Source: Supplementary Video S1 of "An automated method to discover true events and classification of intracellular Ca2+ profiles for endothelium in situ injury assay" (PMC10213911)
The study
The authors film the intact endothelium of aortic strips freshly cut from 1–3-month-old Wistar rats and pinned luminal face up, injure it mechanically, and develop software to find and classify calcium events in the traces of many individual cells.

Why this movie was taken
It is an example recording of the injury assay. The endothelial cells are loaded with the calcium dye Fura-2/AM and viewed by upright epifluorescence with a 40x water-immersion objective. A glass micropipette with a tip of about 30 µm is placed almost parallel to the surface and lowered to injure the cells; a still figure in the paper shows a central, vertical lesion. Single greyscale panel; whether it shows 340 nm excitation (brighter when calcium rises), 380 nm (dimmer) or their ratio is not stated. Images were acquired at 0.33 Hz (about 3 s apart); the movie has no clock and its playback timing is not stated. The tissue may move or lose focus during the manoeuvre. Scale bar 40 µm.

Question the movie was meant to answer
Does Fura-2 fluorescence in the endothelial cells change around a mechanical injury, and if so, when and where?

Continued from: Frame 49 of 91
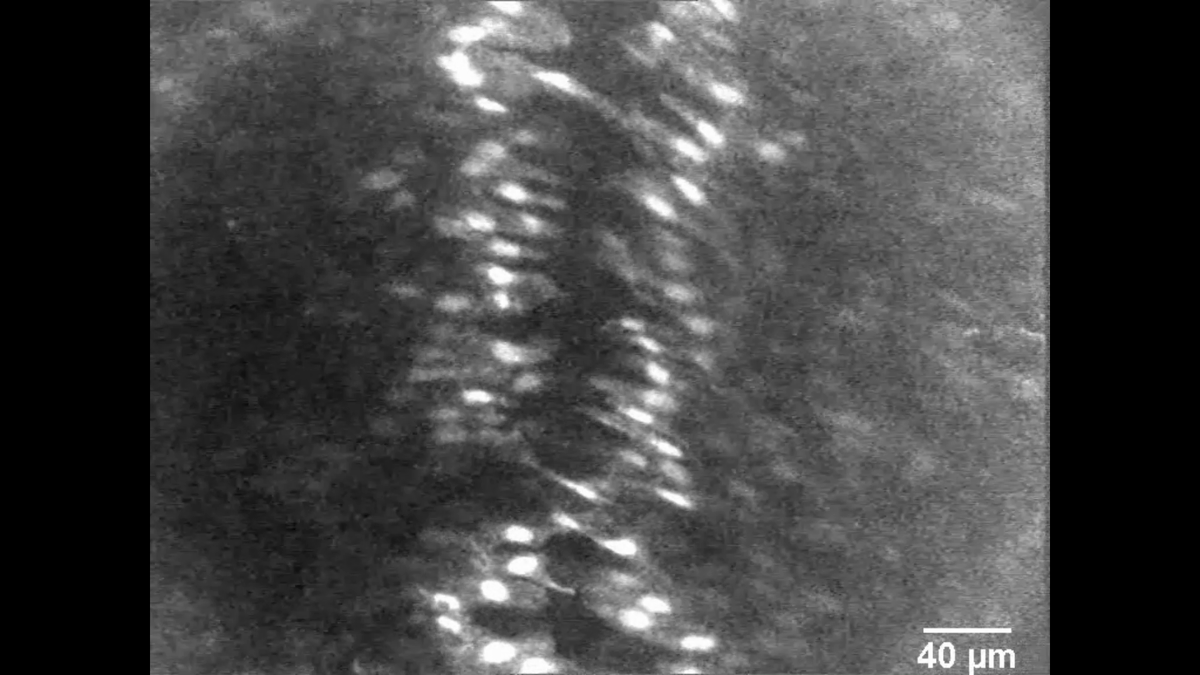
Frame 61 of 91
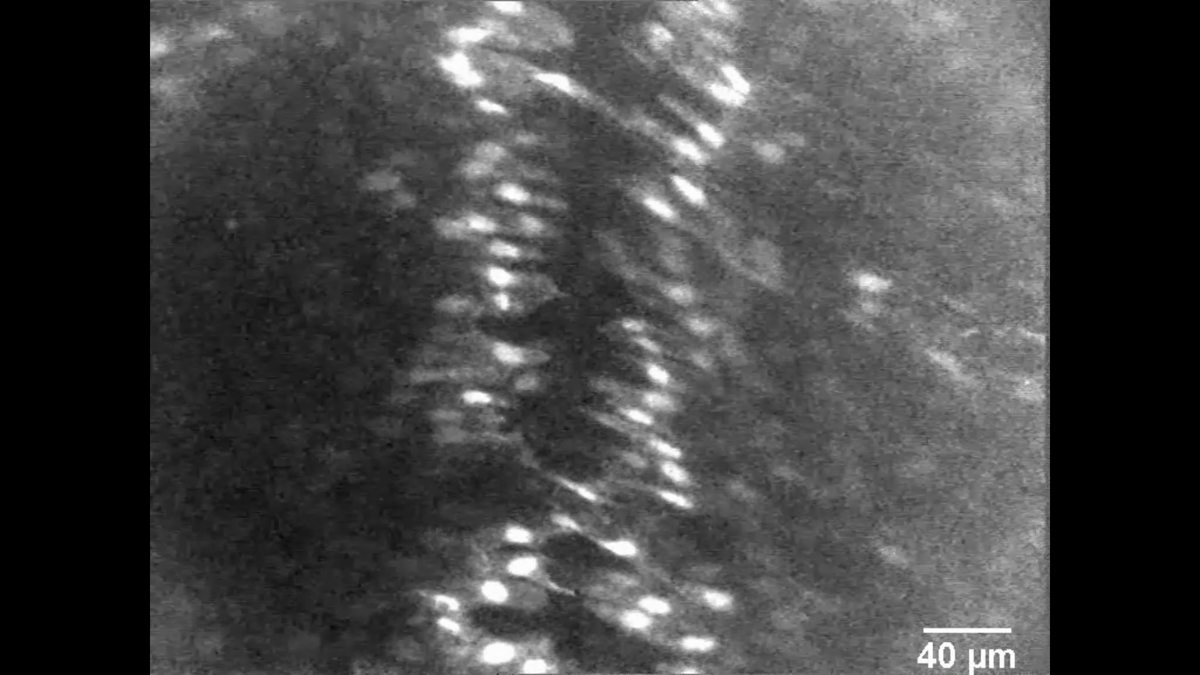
The injured endothelium has largely stopped spreading calcium outward and now fires in small, local groups around a persistently elevated wound edge. On one flank, an outer cell and a spindle about 90 µm beyond it brighten nearly together. A cell between them, about 40 µm inward of the spindle, fires later, followed by its immediate neighbour as it dims. The spindle is the far cell that already fired just before the injury, so its activity need not depend on the wound. This order does not fit a wave leaving the lesion; local coupling or ATP could link the neighbours, with spontaneous firing likely farther out.

Beyond the opposite flank, the pair seen earlier fades, then fires again one cell after the other, about 12 µm apart, 20–30 seconds after their previous peaks. Lower on that flank, a cell that lit at the outer limit of the injury wave and then recovered fires again briefly, about a minute later. Both show repeated transients, as refilled stores release calcium again under low IP3. On the other lower flank a cell lights abruptly and remains bright, and an inner-row cell also rises, so inner signals are not simply trapped dye. Most border cells stay high, and the lesion shows no closure.

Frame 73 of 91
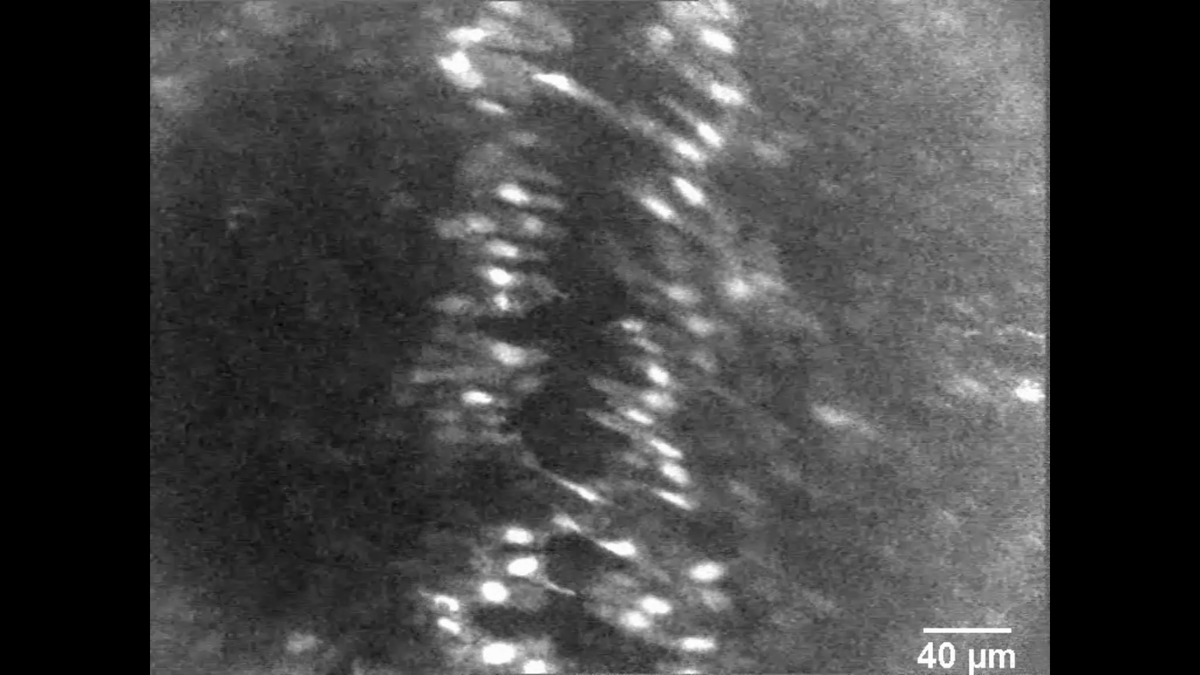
The surviving endothelium still fires in short, local transients outside the wound edge, with cells taking turns rather than forming a new wave around the lesion. On the lower flank, one cell fades over several steps, then its neighbour about 13 µm away lights abruptly. Higher on that flank, an outer cell brightens and dims before another about 20 µm farther along fires; that second cell had joined the injury wave and recovered. On the opposite flank, one of the previously paired cells flashes again, 20–25 seconds after its last peak, strengthening the case for repeated store release.

Lower on that side, well outside the inner rows, a small group fires in sequence: signal appears at the limit of the field, then crosses about 13 µm into a neighbouring cell in roughly 9 seconds before fading. Such handoffs could reflect coupling or shared low ATP, with each cell firing once its IP3 receptors and stores recover; chance timing remains possible. Farther out on the other flank, a spindle about 75 µm beyond the inner row and a cell at the field's edge brighten almost together. Both have fired before, the edge cell already before the injury, so part of this activity is probably spontaneous.

Many inner cells stay high, but some beside steady neighbours keep dimming, suggesting slow, uneven recovery or dye loss. The denuded gaps remain open.

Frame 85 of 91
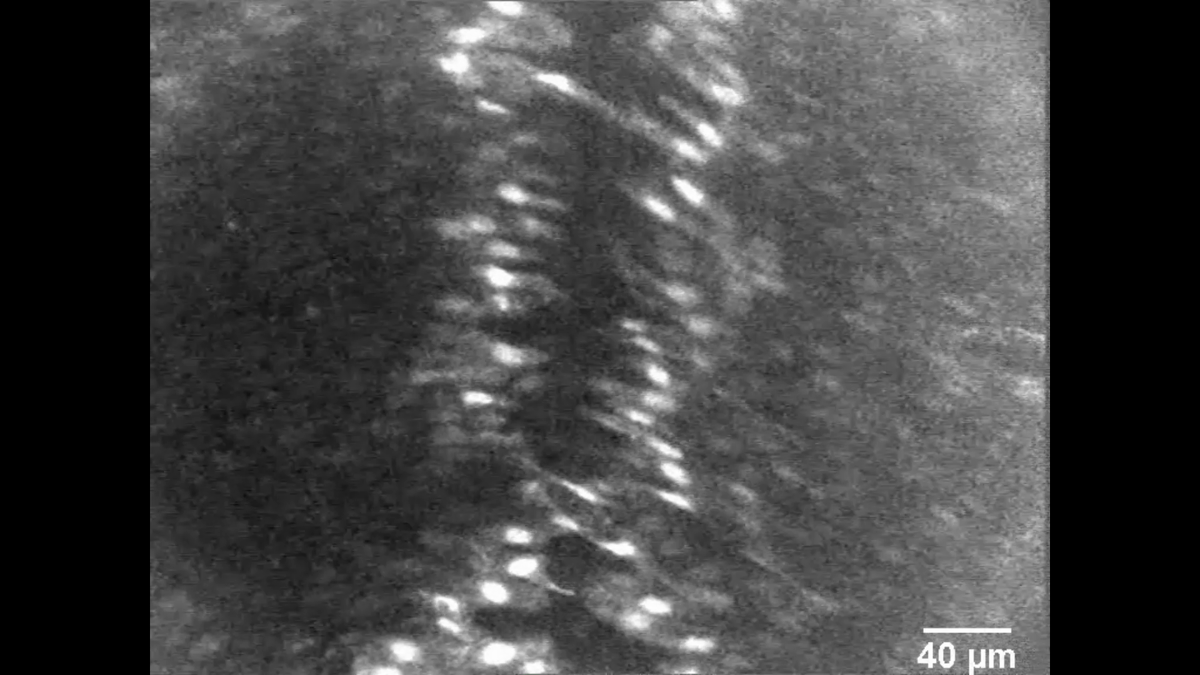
Calcium signalling away from the wound continues as separate, short transients, and one runs toward the lesion. Far out, the spindle clears its calcium within about two to four movie frames. The cell at the field's edge stays high much longer, and a neighbour about 35–40 µm closer to the wound rises sharply, peaks, then fades over several frames. These are the two cells that fired in the same order just before the injury. This repeated inward order, well over 100 µm from the lesion, argues against freshly spreading ATP from the wound and favours spontaneous firing or local coupling.

On that flank, two adjacent cells just outside the inner row brighten and recover, both having fired earlier after the injury, and a lower cell loses its signal. Across the lesion, two cells beyond the lower border fire abruptly in the last step. Both had joined the outer limit of the injury wave and recovered, and for one this is a third transient, each about a minute after the last, so these cells oscillate slowly.

At the wound, cells a row or so back from the lane mostly stay bright, while about half of those nearest it have lost more than half of their rise. Sustained calcium entry with slow, uneven recovery probably explains this, though dye loss could contribute. The gaps look softer, but their bordering cells have not advanced, so a slight focus shift is likelier than closure.

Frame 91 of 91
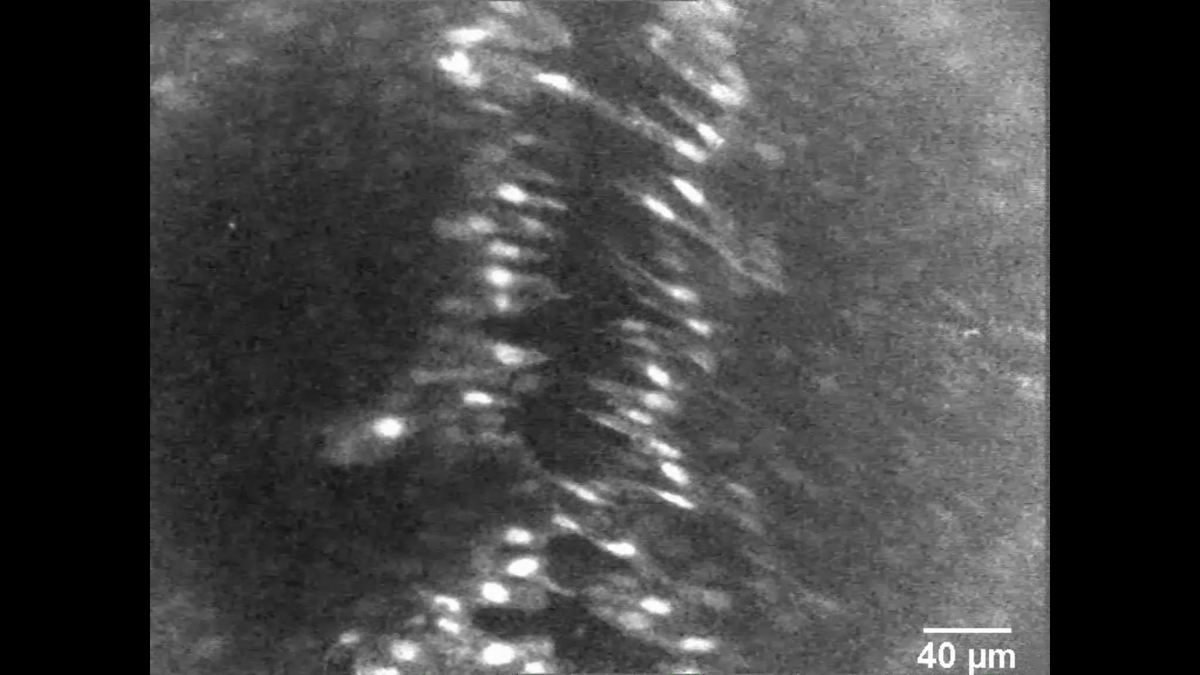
The surviving endothelium ends the movie still excitable, firing alone or in small groups around an inner edge that is only partly elevated. On one flank, about 40 µm outside the inner row, a silent patch lights faintly at its end away from the wound, then along about 35 µm, and its end nearer the wound becomes brightest last. If this is one elongated cell, calcium release probably starts at the outer end and spreads through neighbouring IP3 receptors toward the nucleus; two coupled cells could look similar. No lit neighbour links it to the wound edge.

A cell bordering the lower lesion flashes and clears within a few movie frames. It is one of the cells that faded soon after the injury, so it had kept its dye and lowered its calcium; a sealed membrane and working pumps explain this better than dye leakage. Border cells are therefore not all committed to sustained calcium entry. Lower on that flank, the two cells that had just fired stay bright, and a third, about 15 µm beyond the nearer one, fires next and partly recovers, so the signal probably passes locally outward. The far field-edge cell finally dims.

About half of the cells nearest the lesion have lost most of their rise, while those slightly farther back mostly remain bright. Cell edges sharpen again without advancing, supporting the focus-shift explanation: the lesion has not closed.

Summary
The aortic endothelium keeps cytosolic calcium low with pumps, and neighbours signal through ATP and gap junctions. Before injury (frames 1–16), a few cells faded or fired independently, probably spontaneously. At frame 17 a band about 60–80 µm wide lit almost together as the pipette struck. By frames 19–20 a denuded lane was visible and the response had spread to 120–135 µm, then slowed to 145–160 µm by frame 23 and broke into scattered responders by frame 29. The front fell from about 5–6 to 2 µm/s or less, if each distinct image took 3 seconds. This decrement suits diluting ATP or weakening IP3 transfer, which the movie cannot separate. In earlier work on the same tissue the wave also stopped within about four rows [PMC3851245].

From frames 29–37, outer cells recovered first while inner rows stayed bright, probably through continued calcium entry. From frame 37 to 91, cells outside the inner rows fired brief transients, several of them repeatedly, and the lesion stayed open. Every third movie frame is a repeat, so the period after injury holds 49 distinct steps, about 2.5 minutes at 3 seconds each.

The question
Yes: Fura-2 fluorescence changes around the injury. It rises within one frame step along the pipette's path (frame 17), then in successive rows of surviving cells on both flanks (frames 19–26). The rise is brief in most cells beyond about 55 µm from the lesion's midline (frames 29–37) and lasts longest 25–55 µm from it. Cells closest to the lane fade slowly: by frame 91 about half of those within 40 µm have lost more than half of their rise, so the dark gap looks wider. Most cells farther out never join the wave.

The movie answers where and in what order clearly, but when only partly, because real timing is inferred from the stated acquisition rate and the first contact falls between frames. The excitation mode is unstated, so brightening is only inferred to mean rising calcium, though its spread and recovery strongly support this. Saturation, dye loss, focus shifts and a field-wide dimming at injury limit amplitude and late recovery.

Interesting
1. Wound-edge cells differ. Many stay bright for minutes, yet one border cell responded to the injury, cleared by about frame 37, and fired again at frame 86, so it kept its dye and its pumps. Edge cells may differ in membrane damage, sealing or entry through unpaired connexin hemichannels, proposed in this tissue [PMC3851245]. The difference is fairly certain, its cause is not. Test with calcium-free bath, hemichannel blockers and a membrane-impermeant dye, using unsaturated ratio imaging.

2. Outer cells fire again after the wave (frames 34–91). One on the lower flank fired three times about a minute apart (frames 25, 56–58 and 85), and another beyond the upper flank every 20–40 seconds. Wounded corneal endothelium shows similar ATP-dependent oscillations [PMC6409003]. But two far cells that fired in sequence before the injury (frames 13–16) repeated that order at frames 71–76, so some firing is probably spontaneous. Repetition is quite certain, coordination is not. Compare firing before and after injury and in uninjured strips, with apyrase, P2Y antagonists and gap-junction blockers.

3. A few thin, bright cells still cross the denuded gaps from frame 20 to 91. They may be survivors under tension that could carry signals or guide repair, or remnants holding dye. One lies where a cell was persistently bright before the injury, so its brightness is not evidence of a wound response. I am confident they persist, unsure they live. Test with viability and junction staining, then follow them for hours.

